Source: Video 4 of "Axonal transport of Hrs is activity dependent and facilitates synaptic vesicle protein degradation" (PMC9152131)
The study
The authors film fluorescently tagged endosomal proteins in axons of cultured rat hippocampal neurons and test how neuronal activity and kinesin motors relate to their transport.

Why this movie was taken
It is the untreated-activity (DMSO vehicle) condition for Rab5, a small GTPase and early endosome marker, to be compared with neurons given bicuculline and 4-aminopyridine, which raise firing. Neurons, 13-15 days in vitro, express EGFP-Rab5 (shown in grey, bright where Rab5 is) by lentivirus and grow in microfluidic chambers that separate axons from cell bodies. Single panel, epifluorescence, one frame every 5 s, 0 to 245 s. The soma lies to the right, so leftward is away from it. No scale bar in the frames.

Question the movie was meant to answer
How do Rab5 puncta behave in the axon under control conditions: do they move, and if so in which direction and how fast?

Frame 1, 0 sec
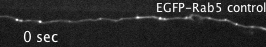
This axon of a cultured hippocampal neuron carries its early endosomes in a single thin process, and EGFP-Rab5 shows where they are. In its GTP-bound form Rab5 sits on endosomal membrane and recruits effectors for tethering, fusion and sorting of material taken up at the surface, including synaptic vesicle proteins at presynaptic sites. In its GDP-bound form, GDI can extract it into the cytosol. Axonal microtubules point their plus ends away from the soma, so kinesins would carry an endosome outward and dynein would carry it back. The movie asks how much of this traffic occurs without drugs that raise firing.

At the start, Rab5 is concentrated in a few bright puncta at uneven intervals, with two prominent ones in the distal stretch, others midway, and smaller ones toward the soma. The most distal has a dimmer neighbour on its somal side, probably a second endosome or cluster. Each punctum could be one endosome or several below the resolution limit, perhaps held at a bouton, though no synaptic marker tests that. The fainter continuous signal between them probably combines cytosolic Rab5 with small unresolved vesicles. At a small loop in the proximal half, the shaft's signal bows around an arch with none running straight across, so endosomes passing here probably follow the arch; a faint stub below it may be a side process. One frame cannot separate moving endosomes from parked ones.

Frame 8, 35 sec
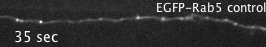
One early endosome leaves its neighbour and travels toward the soma while most of the others stay parked. Midway along the axon, two adjoining Rab5 puncta move apart by 5 s, and the somal one then pauses until about 20 s. It next runs somaward over three successive frames, nearing the cluster beside the loop by 35 s, while its brighter partner creeps only slightly the same way. A pause followed by a directed run is more like motor transport than diffusion, and the axon's microtubule polarity makes dynein the likely motor. The split could be two endosomes parting or one dividing, since they were barely resolved at the start.

The two bright distal puncta and the distal one's dim neighbour hold position, so those endosomes are probably tethered or not engaged by active motors. Nearer the soma, small outward shifts are too short to establish a run. The proximal stretch also blurs late, so its fading puncta need not mean Rab5 loss.

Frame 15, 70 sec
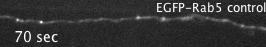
The early endosome that ran somaward earlier now slows and settles against the cluster beside the loop. Its Rab5 punctum is distinct at 35-40 s, edges closer, and at 60 s blends with the next one, yet a dip separates the two again at 65-70 s. It has therefore probably docked or crowded in without completely fusing, although Rab5 effectors can promote fusion.

Closer to the soma, a second endosome probably makes a fast somaward hop. Its punctum holds until 40 s, dims at 45 s, and a punctum appears farther somaward at 50 s, about a third of the spacing between the bright midway puncta away, then stays nearby with a slight outward drift. Dynein pulling briefly before the endosome stalls would fit, although a different endosome could have arrived as the first faded.

In the dim stretch between the distal and midway endosomes, a faint punctum probably edges outward between 40 and 60 s, so some traffic may lie near the detection limit. The two bright distal endosomes, the distal one's dim neighbour and the two bright midway puncta stay parked, so motion here is sparse and intermittent. Softer focus at 65-70 s probably explains their late dimming.

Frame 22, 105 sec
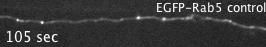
An early endosome in the proximal stretch now travels outward, the first clear run away from the soma. Its Rab5 punctum advances in uneven steps from 70 to 100 s, covering about half the spacing between the two bright midway puncta, then holds at 105 s just short of a dimmer, broader parked punctum. Repeated steps one way favour a motor over diffusion, and with plus ends pointing outward, a kinesin is the likely one. The short steps suggest interrupted engagement or opposing dynein, though sampling every 5 s cannot resolve that.

This is probably the endosome that seemed to hop somaward by 50 s, so the slight outward drift noted then now looks like the start of this run. If so, one endosome reversed direction, as cargo carrying both motor types can. A fainter endosome farther out also starts outward after 95 s and by 105 s lies right beside a parked punctum on the somal side of the loop.

The cluster beside the loop resolves into separate puncta at 95 s, including one about where the earlier somaward runner docked, which favours crowding over complete fusion. The distal and midway puncta stay essentially parked. Puncta sharpen again at 95 s, supporting defocus rather than Rab5 loss as the cause of earlier dimming.

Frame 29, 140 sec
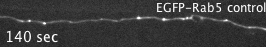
The most distal early endosome, parked until now, travels toward the soma, so its long hold was a reversible pause. Its Rab5 punctum starts moving after 110 s, overlaps its dim neighbour at 115-120 s, then emerges as a compact spot by 130 s and stalls at 135-140 s, having about halved its distance to the next bright endosome. Dynein is the likely motor. The dim neighbour remains behind, so the two passed or touched briefly rather than fusing permanently. The next bright endosome, nearly still through 135 s, shifts somaward at 140 s.

A second somaward run happens midway. A faint endosome between the somal bright midway punctum and the loop holds until 120 s, runs at 120-130 s and reaches the cluster's distal punctum. Only one brighter spot is then resolved there, so the two have probably docked or fused.

Outward movers meet parked endosomes too. The proximal runner holds until 120 s, and by 130 s it and the parked punctum ahead form one spot. The fainter outward mover coincides with its parked punctum at 110 s; by 125 s that site is empty and a single punctum sits at the loop's somal foot, as if both left together. Fusion or unresolved co-movement would look the same. The bright midway endosomes stay parked.

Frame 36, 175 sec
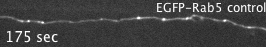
The second of the bright distal early endosomes reverses direction. Its Rab5 punctum stays at its somaward position until 150 s, moves outward by 160 s, then holds. A switch from dynein to kinesin pulling is plausible, though the hop is short enough that elastic recoil of a tether could also explain it. The punctum elongates at 150-160 s, and from 165 s a fainter spot is resolved on its distal side. This may be a small vesicle or tubule separating from it, or a second endosome that had been hidden in its glare.

The endosome that had run somaward from the distal end stays stalled and slips slightly outward by 165 s, so it does not resume its run. In the proximal stretch, the outward runner takes one more small step by 150 s, then pauses as a single compact punctum where the parked one had been.

In the cluster beside the loop, the distal punctum closes on its brighter neighbour and by 160-165 s blends with it, leaving only a weak shoulder at 170-175 s. From 165 s a punctum at the cluster's somal edge edges onto the arch of the loop, probably a slow somaward move by one endosome. The bright midway endosomes remain essentially parked.

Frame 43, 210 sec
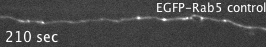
The Rab5-positive endosome stalled at the somal foot of the loop brightens while nearly all the others stay parked. It has been distinct there since about 130 s, dips at 175 s, then from 185 s is clearly brighter than before and persists to 210 s without leaving that spot, even as the rest of the axon dims slightly. It may be gaining Rab5 by recruitment or fusion with smaller vesicles; a second vesicle arriving or rising into focus would look similar. On the distal shoulder of the arch, the punctum that edged out of the cluster also stays, brightest near 195 s, so two endosomes now sit along the loop.

The second bright distal endosome holds position, and the faint spot on its distal side remains resolved and edges slightly outward at 195-205 s. That persistence supports two separate structures over one stretched endosome, but not whether they divided. The endosome that ran somaward from the distal end remains stalled, dimming at 205-210 s, when softer focus is possible.

In the cluster beside the loop, the distal punctum is briefly distinct again at 190 s, consistent with crowded endosomes jostling rather than one fused body. The proximal runner and midway endosomes make no clear run, so pauses dominate this interval.

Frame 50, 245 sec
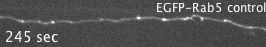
Two distal early endosomes now move toward the soma, so their long stalls were again reversible pauses. The one that had run somaward from the distal end restarts, its Rab5 punctum stepping forward by 220 s, holding to 230 s, then advancing in every frame to 245 s as it dims. The second bright one starts after 230 s and makes a faster run, its longest step at 235-240 s, then stops. Dynein is the likely motor for both, and their different timing and speed argue against the whole axon being shifted.

The second endosome's small companion probably goes with it. It draws in against the bright punctum at 225-230 s, its old place is empty by 235 s, and a faint spot trails at 240-245 s, as if it dropped off part way. A sag in the axon there makes Rab5 at a bend an alternative.

The dim distal neighbour, the two bright midway endosomes and the proximal runner stay essentially parked, the midway pair for most of the movie. In this control axon, Rab5 endosomes mostly pause, with brief runs in both directions and the clearest toward the soma. Without a scale bar, speed can only be compared between endosomes.

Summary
Early endosomes in this axon spend most of their time parked and move in brief runs. Rab5 marks their membranes. With axonal microtubule plus ends pointing outward, dynein probably drives somaward runs and kinesin outward ones, though neither motor is labelled.

At 0 s Rab5 sits in uneven puncta over a fainter signal, probably cytosolic Rab5 plus unresolved vesicles. From 20 s one midway endosome runs somaward and docks at the cluster beside the loop, blending with it at 60 s but resolving again soon after. A proximal endosome steps outward from 70 to 100 s and by 130 s has joined a parked punctum. A fainter one catches another parked punctum by 110 s, and a single spot reaches the loop by 125 s. The most distal endosome, still for almost two minutes, runs somaward at 115-135 s and stalls, while another midway endosome runs into the cluster at 120-130 s. The distal endosome's bright neighbour shifts somaward at 140 s, then back outward by 160 s. Both run somaward at the end. The two bright midway endosomes stay put after slight early creep. Softer focus near 70 s explains some dimming.

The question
Rab5 endosomes do move under control conditions, but intermittently and in both directions. The clearest runs go toward the soma: two midway endosomes (20-35 s and 120-130 s), the most distal one (115-135 s, then 220-245 s) and its neighbour (235-240 s). Two proximal endosomes move outward (70-100 s, then to 150 s; and 95-125 s). Most others pause throughout. The first midway run is about twice as fast as the main outward run: each covers about half the spacing between the bright midway puncta, in 15 s and 30 s.

The movie answers partly. Without a scale bar only relative speed can be judged, and 5 s sampling hides short pauses and reversals. Other hippocampal axons show two-way Rab5 transport with more fast runs toward the soma (PMC6385319), which fits, but one axon cannot establish a bias, and this movie contains no comparison with raised firing.

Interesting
1. Moving endosomes often end at parked ones. The proximal runner, the fainter outward mover and the second midway runner each become inseparable from a parked punctum, and the fainter pair seems to leave together. By contrast, the most distal runner passes its dim neighbour. These could be fusion, docking at a bouton or chance overlap. Moderately sure of the meetings, unsure of fusion; use two-colour cargo, a synaptic marker and faster imaging.

2. Single endosomes may reverse. The second distal endosome shifts somaward, then outward, then runs somaward; the proximal one probably reversed too, after a fast somaward hop near 50 s. Opposing motors on one cargo would fit, though tether recoil could explain the short hop. Moderately sure; image faster and inhibit dynein or kinesin acutely.

3. The loop may be a holding site. The endosome that reached its somal foot by 125 s stays to 245 s and brightens from 185 s, and another edges onto the arch after 165 s and stays. The foot endosome may be gaining Rab5, or a vesicle may have arrived or come into focus. Low confidence about cause; photobleach that spot, add a membrane or cargo marker, and take z-stacks.

